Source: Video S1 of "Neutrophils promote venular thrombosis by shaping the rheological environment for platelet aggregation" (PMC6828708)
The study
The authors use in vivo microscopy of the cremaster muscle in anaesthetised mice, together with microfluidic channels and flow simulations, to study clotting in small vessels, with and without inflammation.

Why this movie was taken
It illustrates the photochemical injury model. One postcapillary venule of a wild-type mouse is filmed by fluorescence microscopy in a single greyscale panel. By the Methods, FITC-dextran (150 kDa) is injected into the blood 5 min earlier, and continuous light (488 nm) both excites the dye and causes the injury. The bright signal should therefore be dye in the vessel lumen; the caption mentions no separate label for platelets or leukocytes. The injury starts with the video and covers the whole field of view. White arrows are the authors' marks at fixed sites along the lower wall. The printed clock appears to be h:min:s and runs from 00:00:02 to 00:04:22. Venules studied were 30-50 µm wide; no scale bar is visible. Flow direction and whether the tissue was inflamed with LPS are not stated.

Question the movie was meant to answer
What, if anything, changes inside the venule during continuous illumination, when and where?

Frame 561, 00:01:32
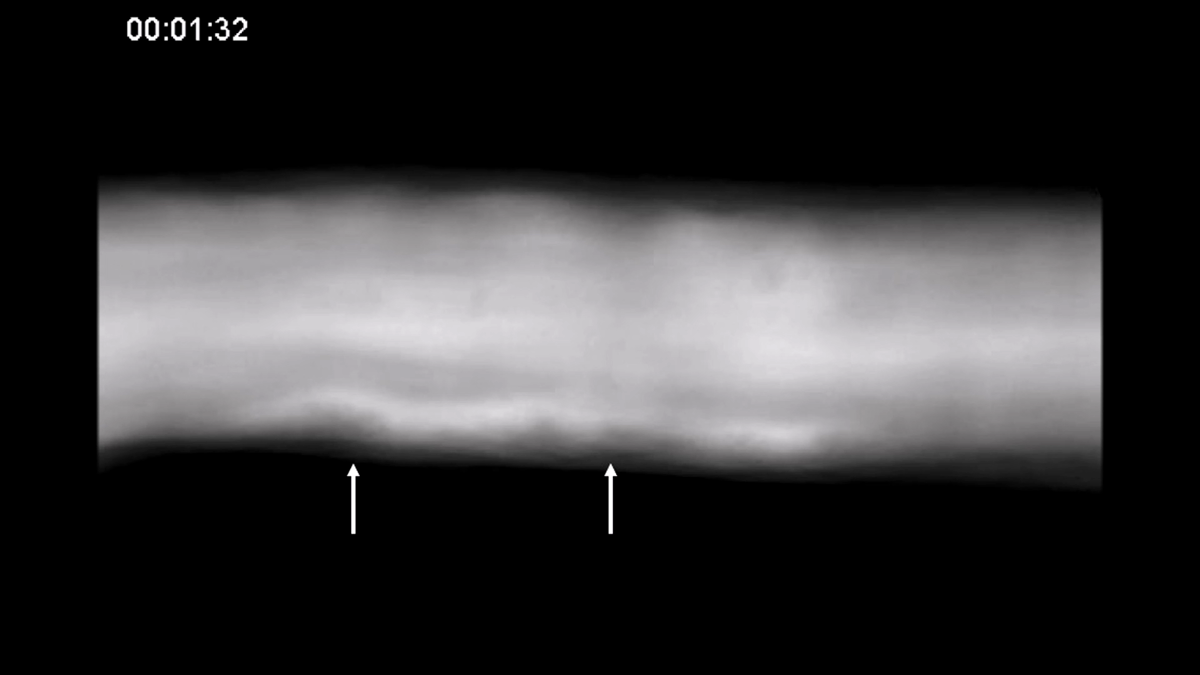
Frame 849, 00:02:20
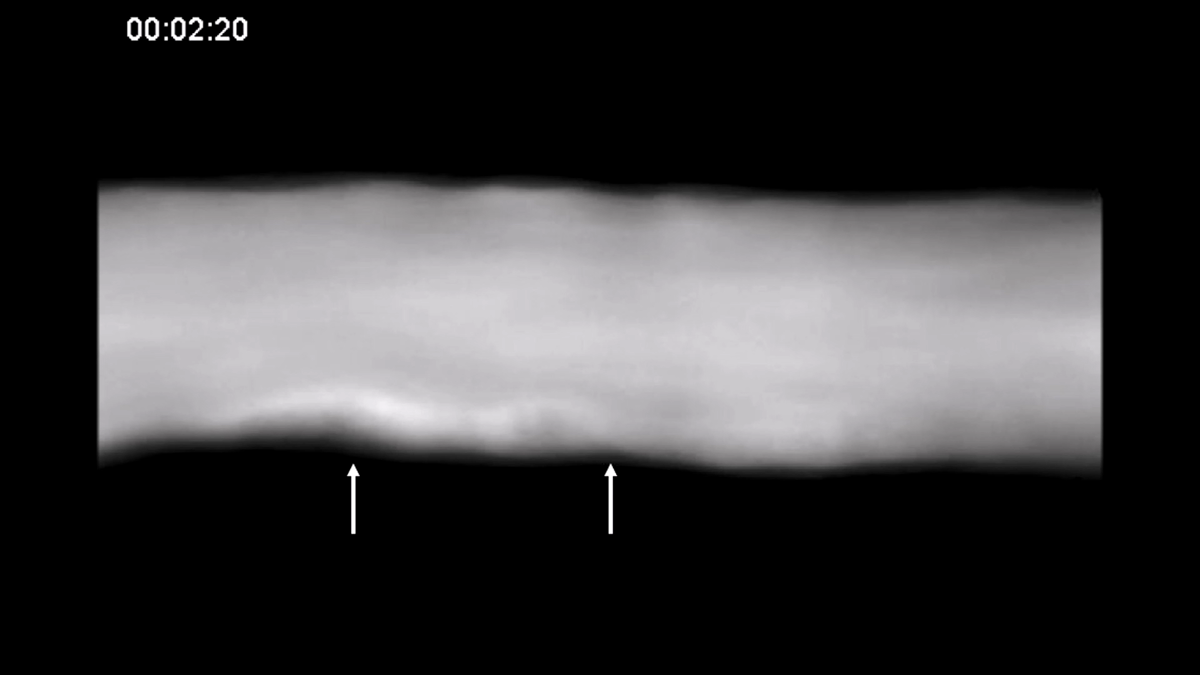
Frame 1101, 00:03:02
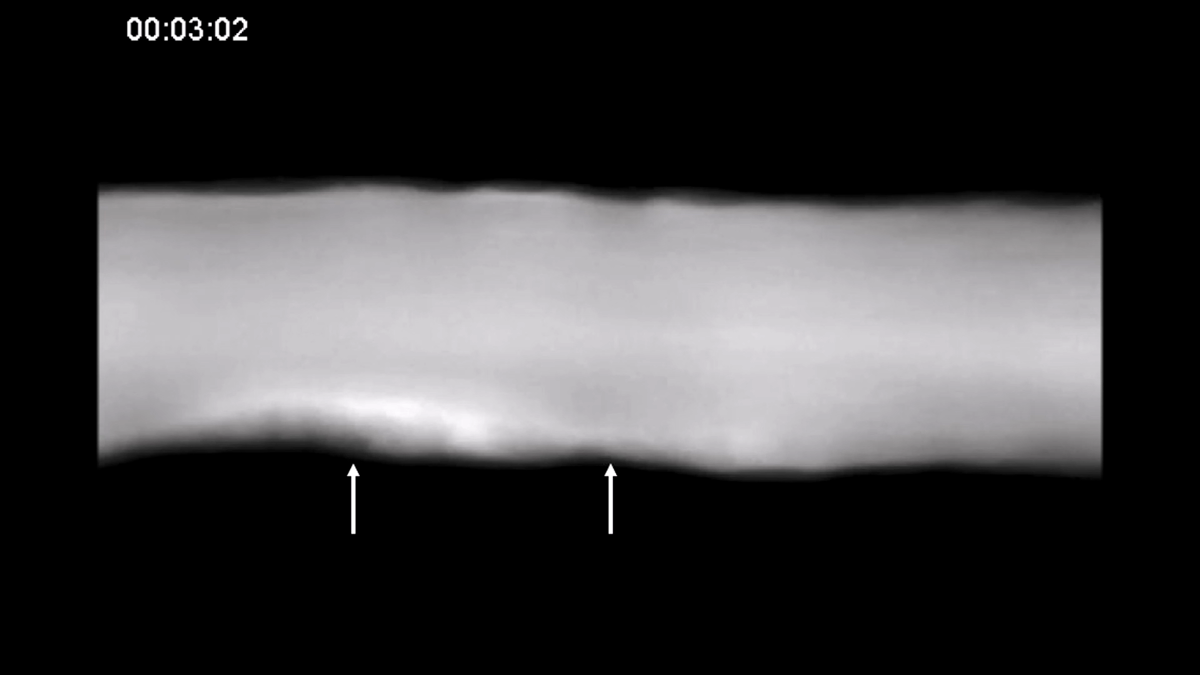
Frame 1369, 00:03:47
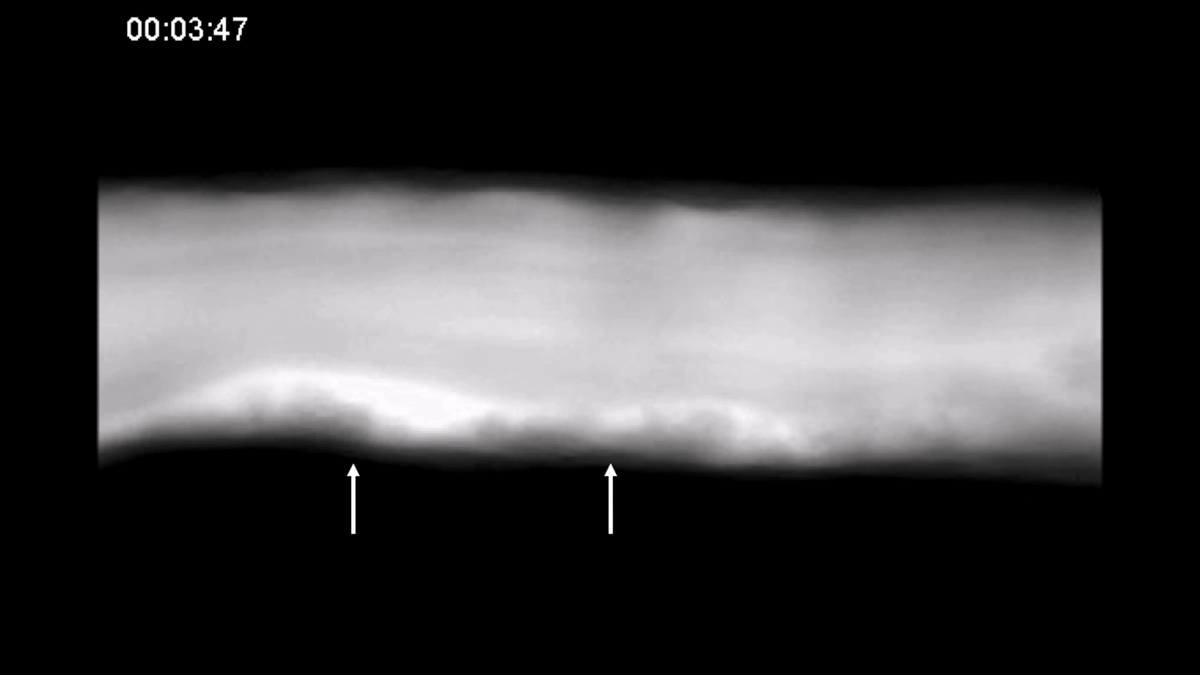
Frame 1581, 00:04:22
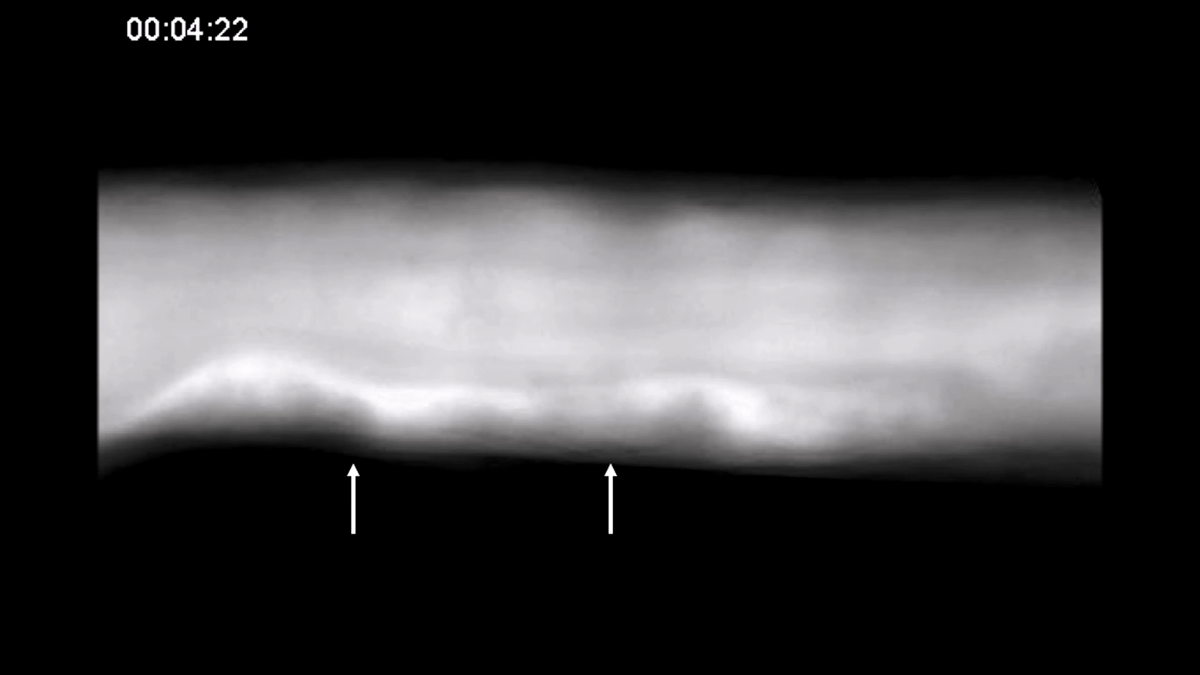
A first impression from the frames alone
A late, unmarked mass at the far end reaches further across the lumen than the marked deposits. Seen: a dim clump is first noticeable near 2:44, a broad shadow lies there at 3:29, and a lobed mass with bright plasma around it is present by 4:07. It reaches about mid-lumen in projection, while the first mound's bright layer reaches about 28% of the vessel's width. A bright wedge also comes in from that end of the segment. The authors' arrows do not mark it. Inference: it could be a fast-growing thrombus at a tributary mouth or bend just out of view, an aggregate growing in from outside the field, or material on the near or far wall that only looks deep in projection. Where it starts matters because it may threaten flow more than the marked sites.

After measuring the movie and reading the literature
Late clump at vessel's end looks thin
Late in this film of one small vein a real, growing clump comes in at the right-hand end and seems to reach halfway across, but it fades from view when the vein's side walls are in sharp focus and dims the dye by only about a tenth, so it is more likely a layer on the near or far wall than a plug across the channel.

Photochemical injury makes platelets stick at several places along a venule; the authors' arrows mark where they first stuck. Does a later, unmarked mass at the right-hand end exist, and does it reach deeper than the marked sites? No calibrated focus series, platelet label or uncropped field exists, so depth, make-up and origin are inferred, for one mass in one vessel.

The mass is real. The film holds about one new image per second. With walls blurred, a shadow at the right border passes threshold in 0 of 47 images at frames 800-1150, 13 of 15 at 1184-1300 and 43 of 44 afterwards. Shifted controls and the strip above do not darken this way. Its rim moves left by roughly 90 pixels, about 10 um if Fig. 1B's scale bar applies. It becomes persistent at about 3:18, just after a focus excursion, so onset is soft.

Its apparent reach is about half the width, but only in projection. In the 3 images after frame 1300 with sharp side walls the shadow is gone, while the first lower-wall mound is still plain. The shadow is only about a tenth of the signal. I infer a layer on the near or far wall, about 70% likely. Evidence against: only three late sharp images; one of four sharp images at 1184-1300 still shows it; shadow does not grade with blur (rho 0.14); and a third lower-wall deposit also fades when the walls are sharp. A deeper plug therefore keeps about 15%.

Of the paper's other movies, S4 is the only comparable dye-only venule, and its mid-lumen texture likewise falls as the wall sharpens (rho -0.51, 215 images). S2 shows labelled thrombi leaving 2 of 2 labelled capillary mouths. S6 starts too late to tell, and S3 and S5 show many sites within the venule. A tributary outside the crop is plausible for S1 but untested.

The source text already reports thrombi growing from capillaries into venules, many venular sites and merging. Fig. 1B calls the segment occluded at 360 s with mottling throughout, and the right end does not stand out. Fig. 2D shows aggregates beside a capillary mouth. What is left as new is one unmarked late site and a caution about reading depth from projection.

Verdict: a genuine, ordinary late aggregate whose half-lumen reach is probably, not certainly, a projection effect. Whether it affects flow was not measured.

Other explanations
1. Growth out of a tributary or bend outside the crop (about 35%; about origin, so compatible with the main reading). For: the front enters at the border; in S2 2 of 2 labelled mouths do this; Fig. 2D shows aggregates beside a capillary mouth. Against: no tributary is visible in S1, and flow direction and LPS status are unknown. Untested.

2. Deep plug that limits flow more than the marked sites (about 15%). For: projected reach about half the width; 1 of 4 early sharp images shows it; the third deposit fades at sharp focus too, so fading alone does not prove thinness. Against: 10% shadow, 0 of 3 late sharp images while the first mound persists. Flow was not measured.

3. Existing structure shown by drift or refocus (about 10%). For: it persists only after the 3:08-3:16 excursion. Against: 0 of 47 equally blurred earlier images show it; the front advances about 90 px while the block-median offset is about 2.5 px after frame 1400. Single-image drift estimates scatter by 10-40 px, so drift is not excluded image by image.

4. Compression or blending artefact (under 2%): 56 of 59 blurred images after frame 1184 show it.

5. Leukocytes in or instead of platelets: not testable without label; Fig. 5B shows GR-1-positive cells inside occluding thrombi in inflamed venules.

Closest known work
PMC6828708 (source, opened): the nearest. Same injury and probably the same vessel; reports many aggregates that enlarge and merge, and entry from capillaries. Left as new: one unmarked late site in S1 and its dependence on focus.

PMC3401143 (passages opened): same light/dye FITC-dextran injury in mouse cremaster venules; those passages give onset and cessation times, with no site-by-site or focal analysis.

PMC1751084 (search result only, not opened): ferric-chloride thrombosis in cremaster microvessels, a different injury. Six title/abstract searches returned nothing on focal depth of unmarked aggregates; this is weak evidence of absence.

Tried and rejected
First texture measure at the right end was contaminated by the black border, so its negative correlation with wall blur was discarded. First contrast measure was confounded by the standing brightness slope; replaced by rim-to-mass contrast with shifted controls.

Results against my reading, kept: no graded blur-shadow correlation (rho 0.14); frame 1231 sharp yet above threshold; third deposit fades at sharp focus; first mound's crest falls with sharpness in the opposite sense (rho -0.49 with blur). On straightened crops, mass texture does not correlate with blur late (rho -0.07).

My earlier statement that the marked deposits also fade at sharp focus was too broad: the first mound persists and the third, unmarked deposit fades. My earlier count of 4 of 6 movies mixed different features and is withdrawn.

Single-image drift is too noisy. Flow direction is unreadable at one image per second. The bright wedge from about frame 850 was not explained.

